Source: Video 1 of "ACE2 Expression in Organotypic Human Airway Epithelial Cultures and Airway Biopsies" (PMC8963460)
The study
The authors compare human airway cell lines, submerged cultures, air-liquid interface cultures and airway organoids with freshly isolated ("native") human bronchial epithelial cells and airway biopsies, to find a useful model for SARS-CoV-2 work.

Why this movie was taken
The authors wanted to know how the specialised cell types of the airway lining fare outside the body. Native bronchial epithelial cells, not first expanded in culture, were embedded in Matrigel, a gel of extracellular matrix; this movie is of cells 48 h later. The donor and disease status are not stated for this movie. It is a single grey-scale view that appears to be bright-field, with no fluorescent marker, drug or virus mentioned. The printed clock runs from 0.00 to 9.06 s over about 275 frames (about 0.03 s apart). Scale bar 20 µm.

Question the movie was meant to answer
What do native bronchial cells look like in Matrigel at this time, and what movement, if any, can be seen over a few seconds?

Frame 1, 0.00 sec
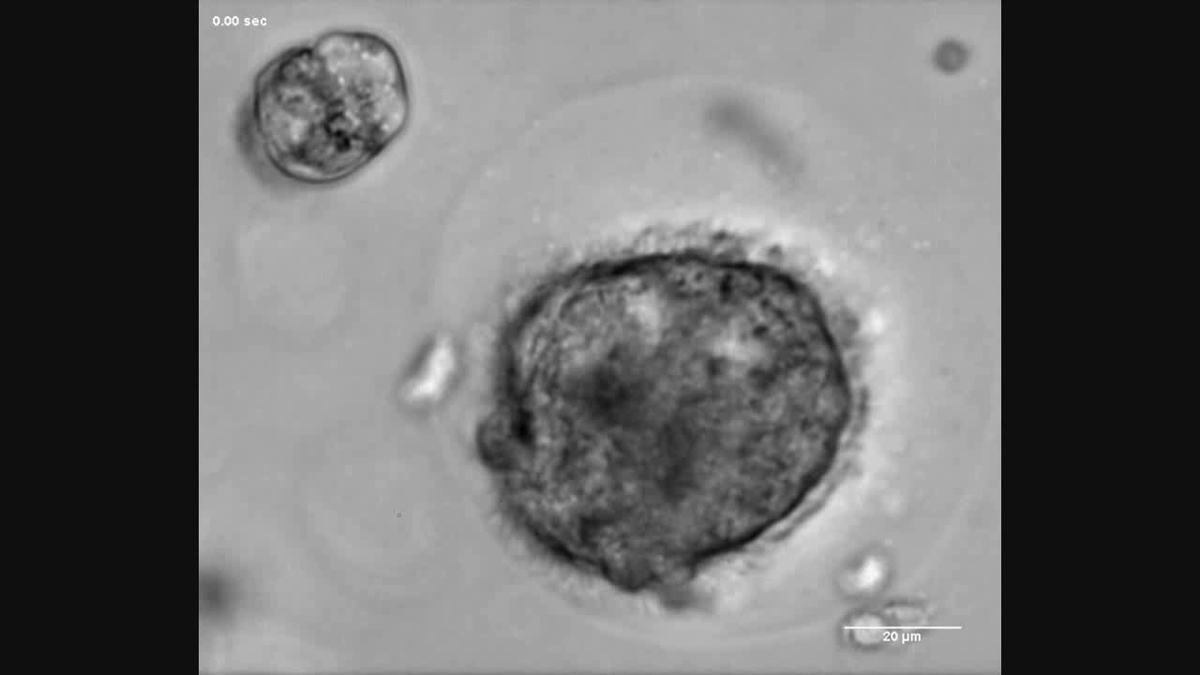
Native human bronchial epithelium is a mosaic of ciliated cells, mucus- and fluid-secreting cells, and basal stem cells. In the airway, each ciliated cell carries a few hundred motile cilia, roughly 6–7 µm long, on its lumen-facing apical surface. Axonemal dynein uses ATP to slide microtubule doublets and bend each cilium, typically several to about 15 times a second, which propels mucus. Here such cells have spent 48 h in Matrigel without prior expansion, and the movie asks whether they keep that specialised form and movement.

The cells have survived, or reassembled, as a compact cluster about 60 µm across, with a smooth, sharply bounded surface and a few rounded cells or blebs protruding from it. A fine fringe several micrometres deep surrounds much of that surface, the right length for cilia. If so, the apical faces point outward, the reverse of an organoid that encloses its lumen; no clear central lumen is visible. A faint, wider ring around the cluster may mark a fluid- or mucus-filled pocket in the gel, which would give cilia room to move, though an optical halo is possible. A neighbouring body about 25 µm across, probably a few cells, shows no obvious fringe. One still cannot show beating; the coming seconds test that.

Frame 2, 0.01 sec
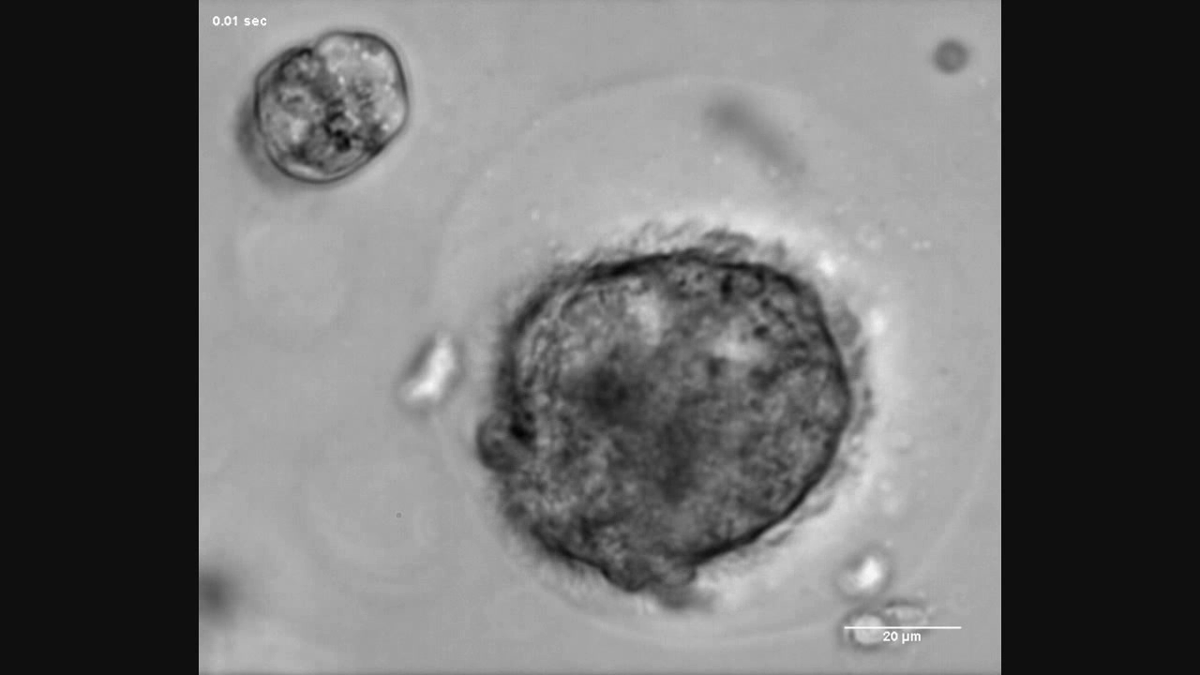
The fringe moves within about a hundredth of a second while the cell bodies stay put, which strongly supports reading it as motile cilia. Along the top of the cluster, separate tufts now lean over and merge into a longer swept band. At the lower right, strands that lay almost flat along the surface now stand out as distinct curved tufts. The cluster's outline, its internal granules and the neighbouring body barely change, so stage vibration or rotation of the whole cluster cannot explain this.

A cilium beating at around 10 Hz takes about 100 ms per cycle, so this interval would catch only part of a stroke. Dynein-driven bending is the likely cause, which would mean these cells still make ATP and have working axonemes after 48 h in the gel. The two regions change differently, probably because their cilia are at different phases or viewed from different angles. Two frames cannot give a rhythm, or separate power from recovery stroke.

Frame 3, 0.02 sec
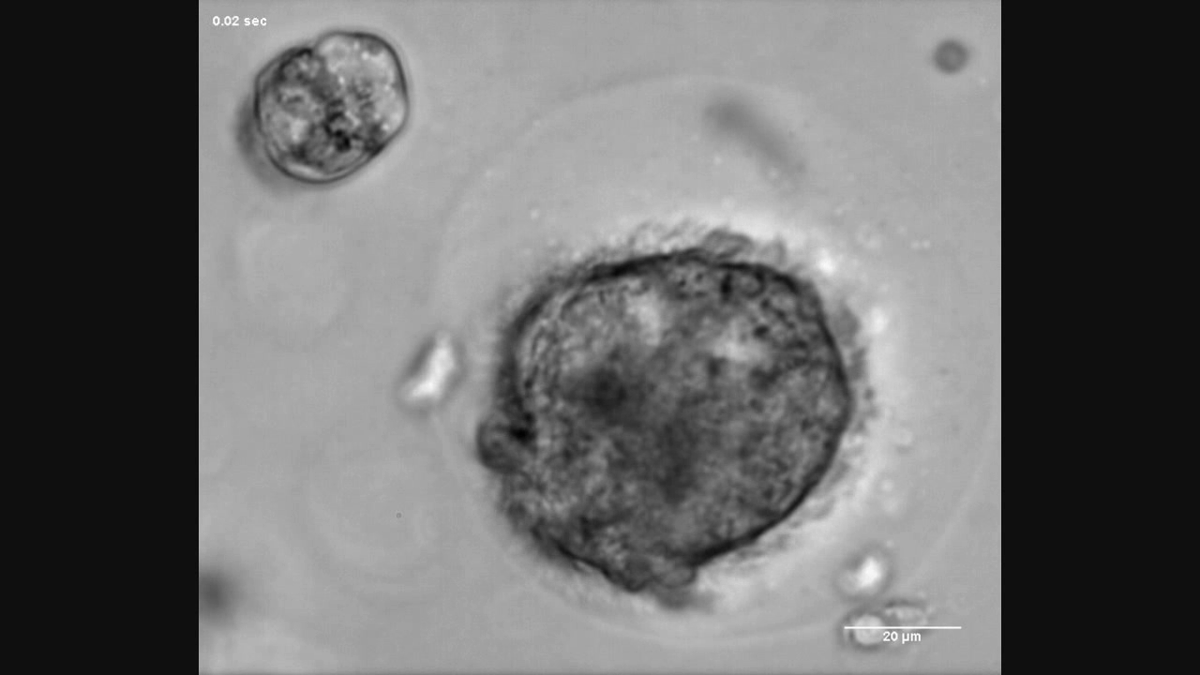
The cilia keep changing shape over the next hundredth of a second, so the first change was not a one-off twitch. On the upper surface, the dark swept band draws up into a rounded, pale-centred tuft, with a second tuft distinct beside it. Cilia within a patch therefore seem to bend together, probably because neighbours share an orientation and are coupled through the fluid around them. At the lower right, the curved tufts lose their sharp outlines and become a broader, fainter fringe. Those cilia have either swung on or tilted out of focus.

Both regions have changed again while the cell bodies, surface blebs and neighbouring body hold still. This fits dynein-driven bending anchored at a stable cell surface, and makes passive drift of the cluster less likely. In both regions the fringe now differs from its starting pose more than it did a hundredth of a second ago, so these cilia are still on one sweep and not yet returning. Three time points do not establish a full cycle, a beat frequency or a wave travelling between cells.

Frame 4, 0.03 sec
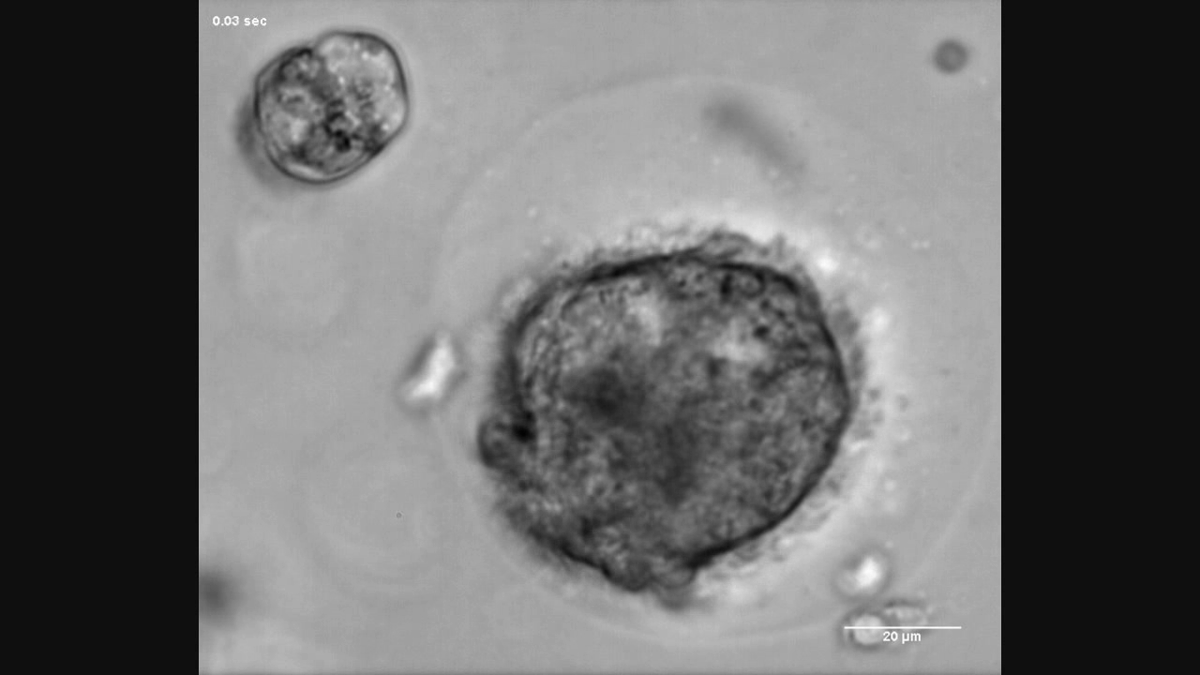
The cilia are still bending, and activity now shows on a third patch of the cluster. On the upper surface, the rounded tuft lowers into a longer, flatter arc against the cells, while the tuft beside it becomes darker and more upright. Neighbouring patches are therefore doing different things at the same instant, so the bundling I inferred earlier probably holds within a tuft but not across the whole surface. At the upper left shoulder, short projections become more distinct. Along the lower right, the blurred fringe breaks into small clumps that stand further from the cells than at the start. The fringe there is still moving away from its opening, flattened pose, so these cilia have probably continued the same sweep and come back into focus.

The cell bodies, blebs and neighbouring body stay still, placing the movement in the cilia. Several ciliated cells thus appear to retain active axonemes. Loss of shared planar orientation or simple phase differences could explain the mismatch; I cannot tell which, and no full cycle is yet established.

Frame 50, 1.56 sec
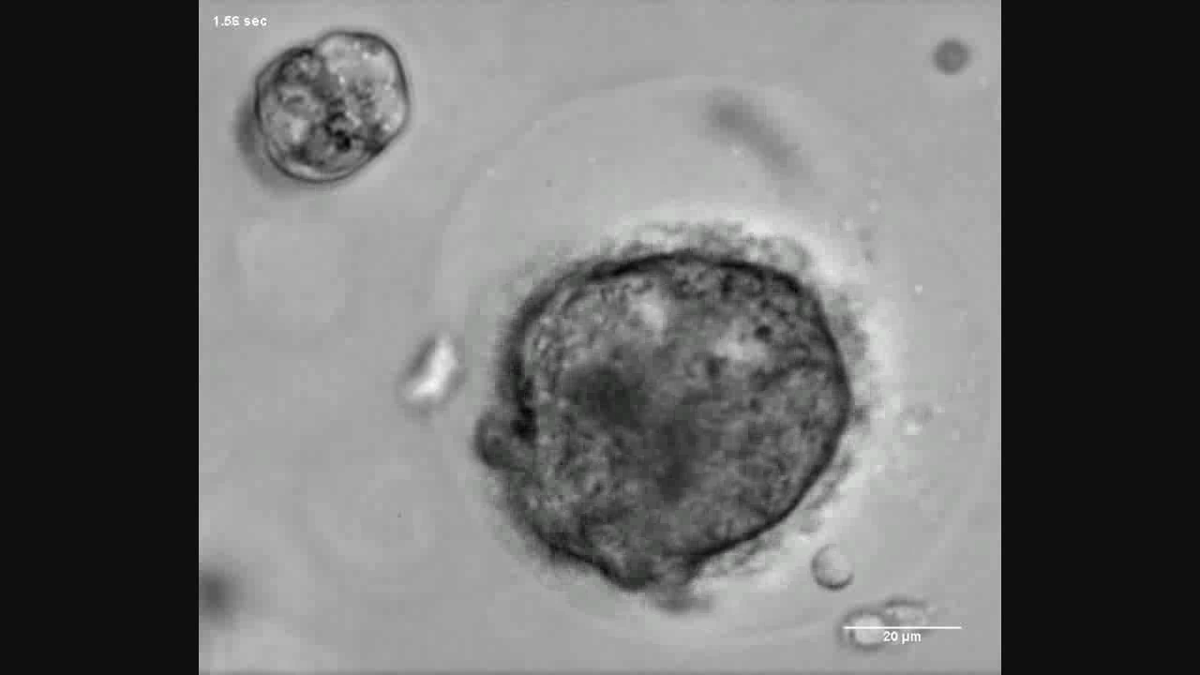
The cilia are still active about 1.5 s later, and they are moving their surroundings as well. The fringe along the upper, right and lower-right surfaces repeats its movement about 8–9 times a second, with no visible pause. That rate depends on the later images, about 0.03 s apart; the opening four were about 0.01 s apart. The cluster keeps its outline but is no longer quite still: its granules swing together to and fro about its centre by roughly a degree, at a similar rate. Beating cilia are probably pushing the whole cluster against something that springs it back.

Beside the lower-right cilia, the bright out-of-focus body can be followed as one sphere about 7 µm across, probably a shed cell or bleb. It travels about 20 µm along the underside in 0.9 s, reverses at about 0.9 s, and returns some 13 µm back at a different focal depth, now sharp and dark-rimmed. That reversal is far too directed for diffusion, so cilia-driven flow probably carries it. Paired bodies just outside the ring have not moved, which favours a fluid-filled pocket over an optical halo.

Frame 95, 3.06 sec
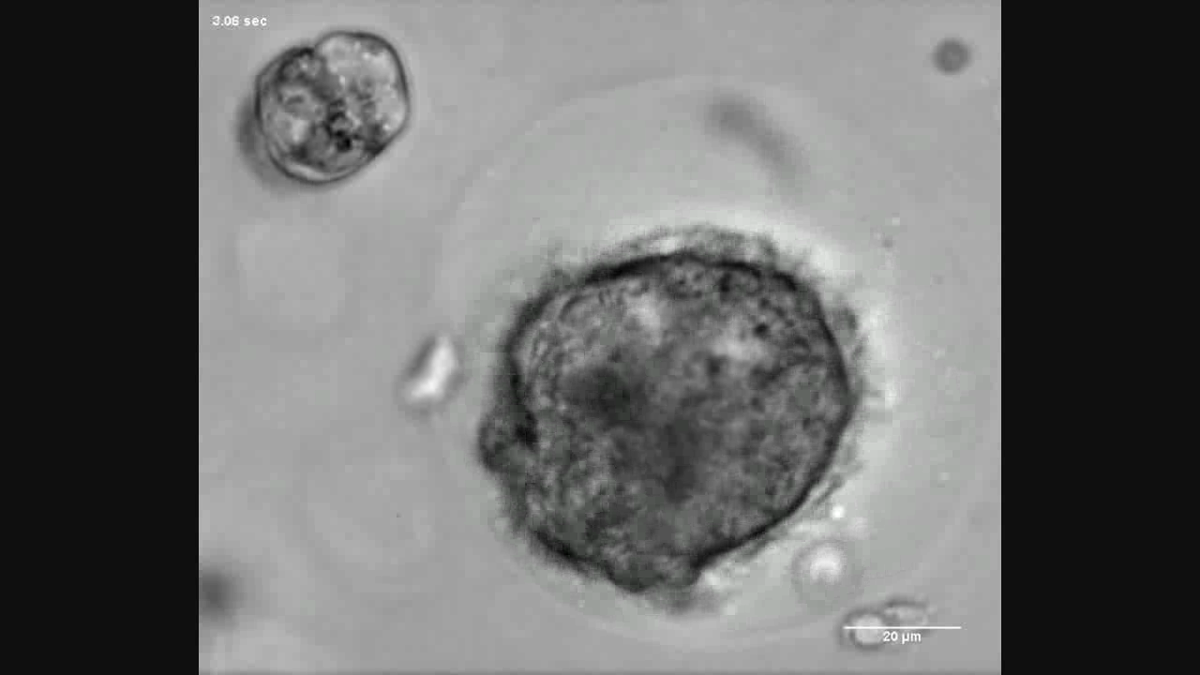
The cilia are still beating at 3 s, and the rate can now be given by patch. Along the lower-right surface they lie flat, rise into tufts, then lie flat again in about 0.12 s, close to 8.7 Hz; the upper patch runs slower, near 7.9 Hz. Both fall within the 7–11.5 Hz found for healthy nasal explant spheroids (PMC5364668). The closely spaced opening images argue against a disguised faster beat, because the fringe took about 0.06 s to reach its greatest change and 0.12 s to come back. Patches at different rates cannot stay in phase. The stroke phases stay unresolved.

The 7 µm sphere has made an excursion: it climbed about 13 µm along the right flank until about 2.5 s, turned, and came back at a different focal depth, so it is bright and blurred again. It now lies only 1–3 µm from its place at 1.56 s. Out at one depth and back at another suggests recirculation inside the closed pocket.

The left bleb seems to change outline over a beat, but its free edge moves only about 0.2 µm. The cluster's rocking and nearby cilia sweeping over it can account for that. The cluster's overall form is otherwise unchanged.

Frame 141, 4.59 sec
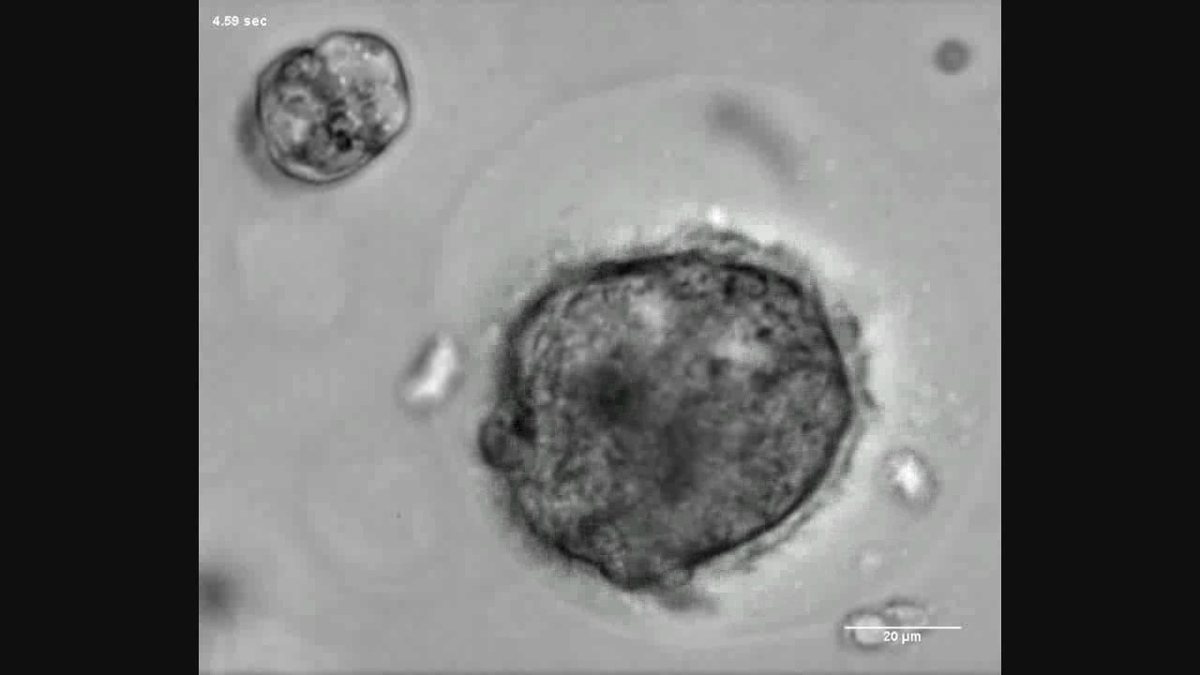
The cilia keep a steady rhythm at 4.6 s and carry loose material to and fro through the pocket. Along the upper, right and lower-right surfaces, they pass from swept bands through separate tufts and back to bands in about 0.12 s. The patches beat at similar but not equal rates, about 7.8 Hz above and 8.4–8.6 Hz along the right and lower right, so they are not locked to one another.

The bright, irregular body beside the right flank is the same sphere as before, now out of focus, about 20 µm from its place at 3.06 s. It first slid on to its lower turning point at about 3.2 s, then changed focal depth and rushed some 20 µm up along the cilia in about half a second, reaching about 50 µm/s. It hung there until about 4.4 s and is now starting back. Fast travel at one depth and a turn at each end are what a closed eddy beside the cilia would give, better than net flow round the cluster. The body shifts only 1–2 µm during one beat near the turn, so transport is uneven.

Above the cluster, a small particle also rises away from the cilia and sinks back toward them. The cluster holds its form while still rocking slightly.

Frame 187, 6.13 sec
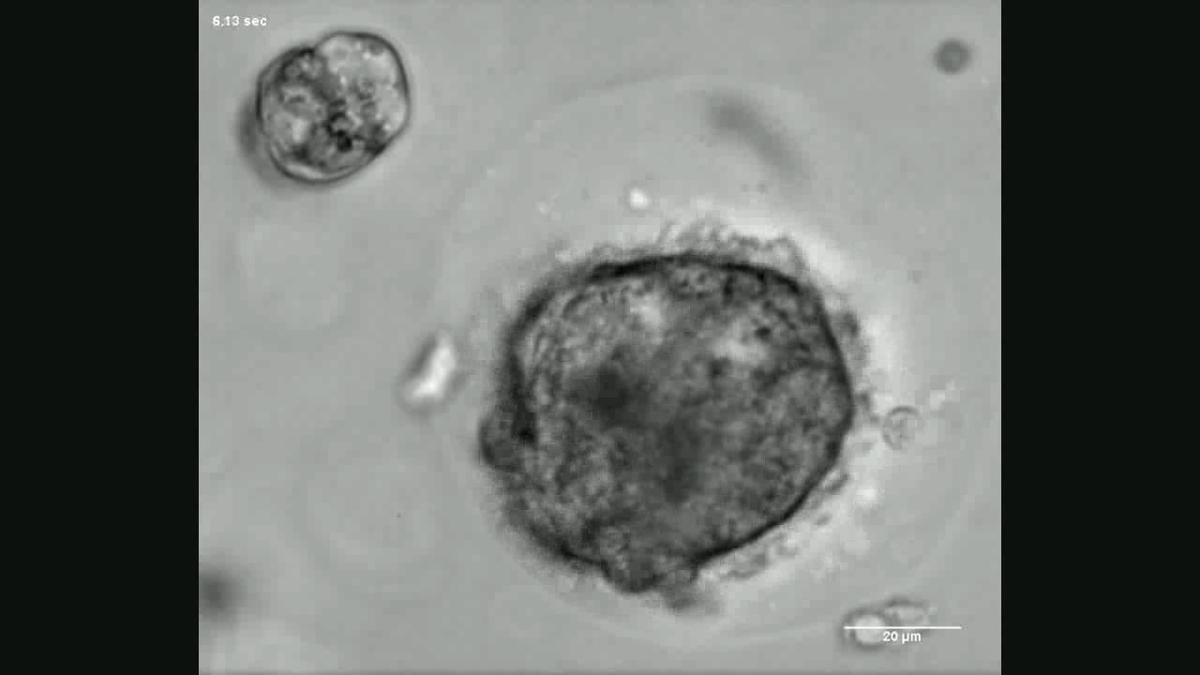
The beating cilia drive the fluid in closed loops beside the cluster. The 6–7 µm sphere by the right flank is the bright body seen at 4.59 s, but it did not simply advance 8 µm: it swept about 19 µm back down the lower-right cilia, turned at about 5.3 s, and climbed again to a point further up the flank than its last turn. Its focus changes on each leg, so the loop probably lies partly in depth. Each full loop takes a little over 2 s.

The sphere's final climb is abrupt. It dips slightly backward, then advances 6–7 µm in about 0.07 s, near 100 µm/s, probably when it enters the fast layer next to the cilia. Power and recovery strokes cannot be identified here.

Above the cluster, what is probably the same small particle lies about 13 µm further along, away from the right flank. It got there in a zigzag, sinking toward the cilia and rising again about once a second. Net drift therefore exists above the cluster, but superimposed on a local eddy; one circulation round the whole cluster is not shown.

The lower-right tufts flatten and return within about 0.12 s, so the rhythm is unchanged.

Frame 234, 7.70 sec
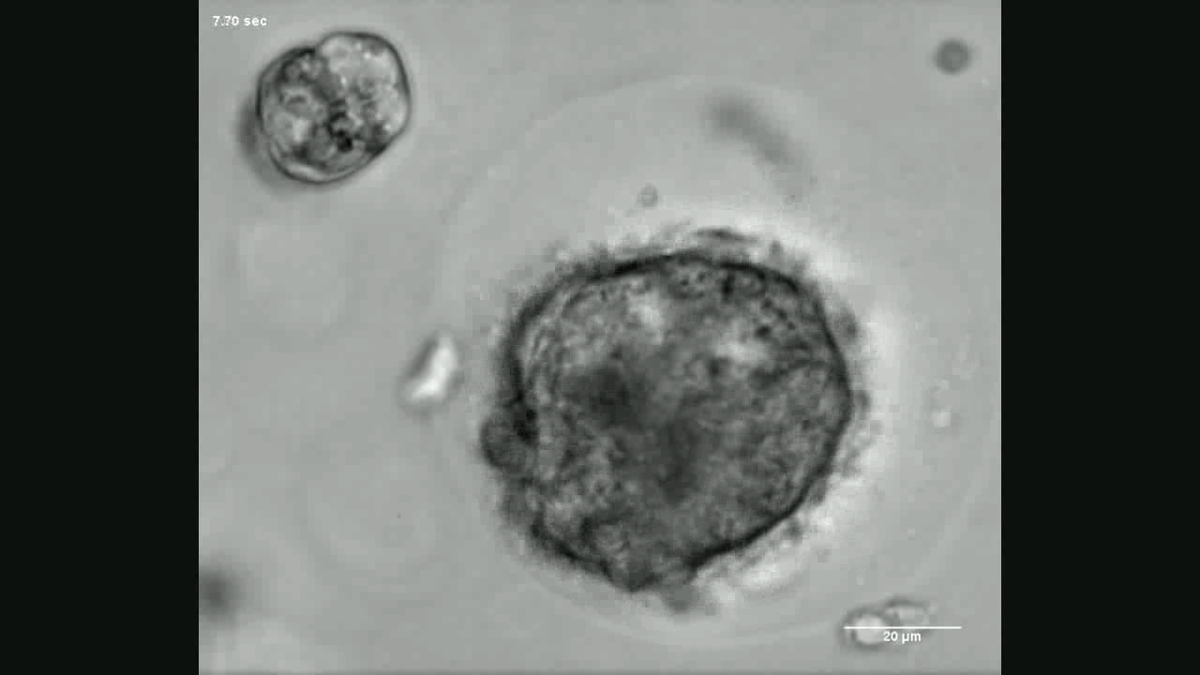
The beating cilia are stirring the pocket in local eddies, not sweeping fluid steadily round the cluster. The 6–7 µm sphere reached its furthest point up the right flank at about 6.3 s, then ran back down some 40 µm over the next 1.4 s, blurring as it went. A pale smear beside the lower-right cilia is probably the sphere near its lower turning point again, though it is too faint here to be certain.

Above the cluster, what is probably the same small particle lies only about 2 µm from its place at 6.13 s, yet it has travelled much further. It rose and moved toward the right flank, came back, sank, and is now moving along the cilia again as a grey disc instead of a bright spot. It goes toward the flank close to the cilia and returns farther out, as expected if the upper patch pushes that way and the fluid has to come back inside a closed pocket.

The beat itself is unchanged. Cilia on the upper surface go from an arched band to separate tufts and back in about 0.13 s.

The cluster still rocks by about a degree with no visible net turn. An elastic hold on the matrix out of view probably restrains it, or opposing patches nearly cancel.

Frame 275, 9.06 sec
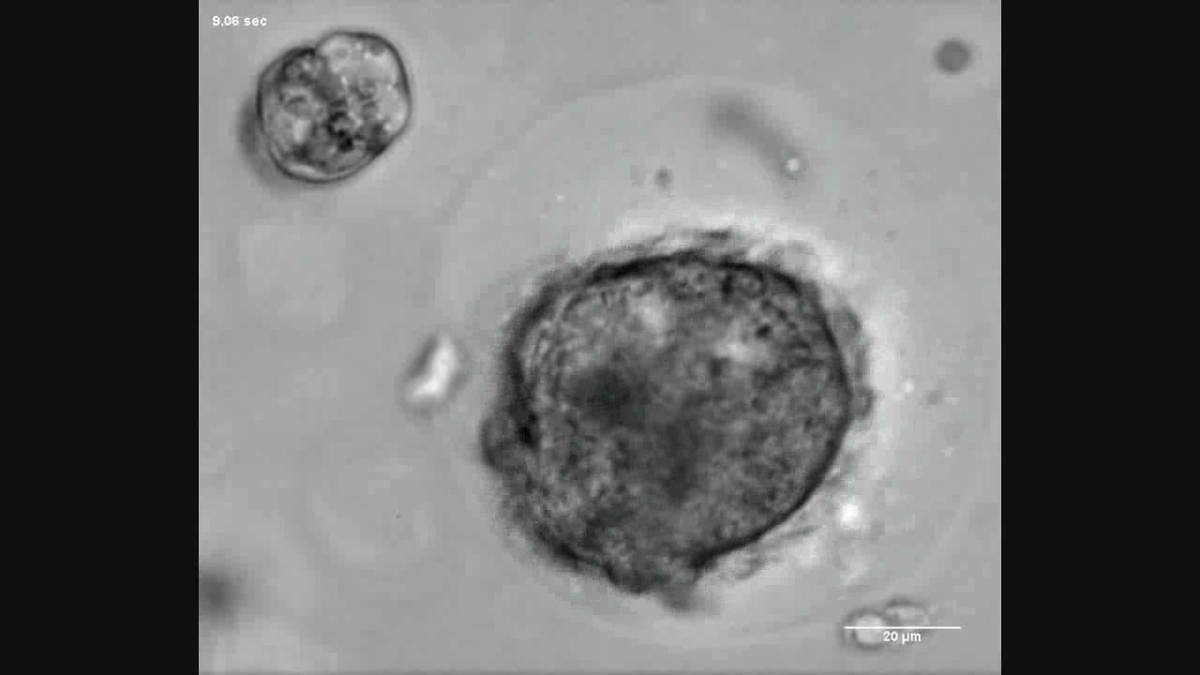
The cilia are still beating at 8–9 Hz at 9 s. On the upper surface they pass from a flat band through separate tufts and back in a little over 0.1 s, while trailing strands appear and fade along the lower right.

The fluid still circulates locally. The small particle above the cluster completes another loop in about 1.2 s: up and back above the cilia, down toward them, then along them toward the right flank. Its last 6–7 µm belong to that near-surface leg, so being only about 4 µm from its place at 7.70 s reflects a nearly closed path. The bright body beside the lower-right cilia is probably the sphere, which turned near the underside at about 7.9 s and climbed about 28 µm to a second turn near 8.8 s; it is now starting back. Other small bodies move nearby, so its identity is less sure than earlier.

The cluster shows no net turn beyond about a degree, although it keeps rocking. At 48 h, then, its ciliated cells keep working, outward-facing cilia; this unlabelled view cannot show how secretory or basal cells fare.

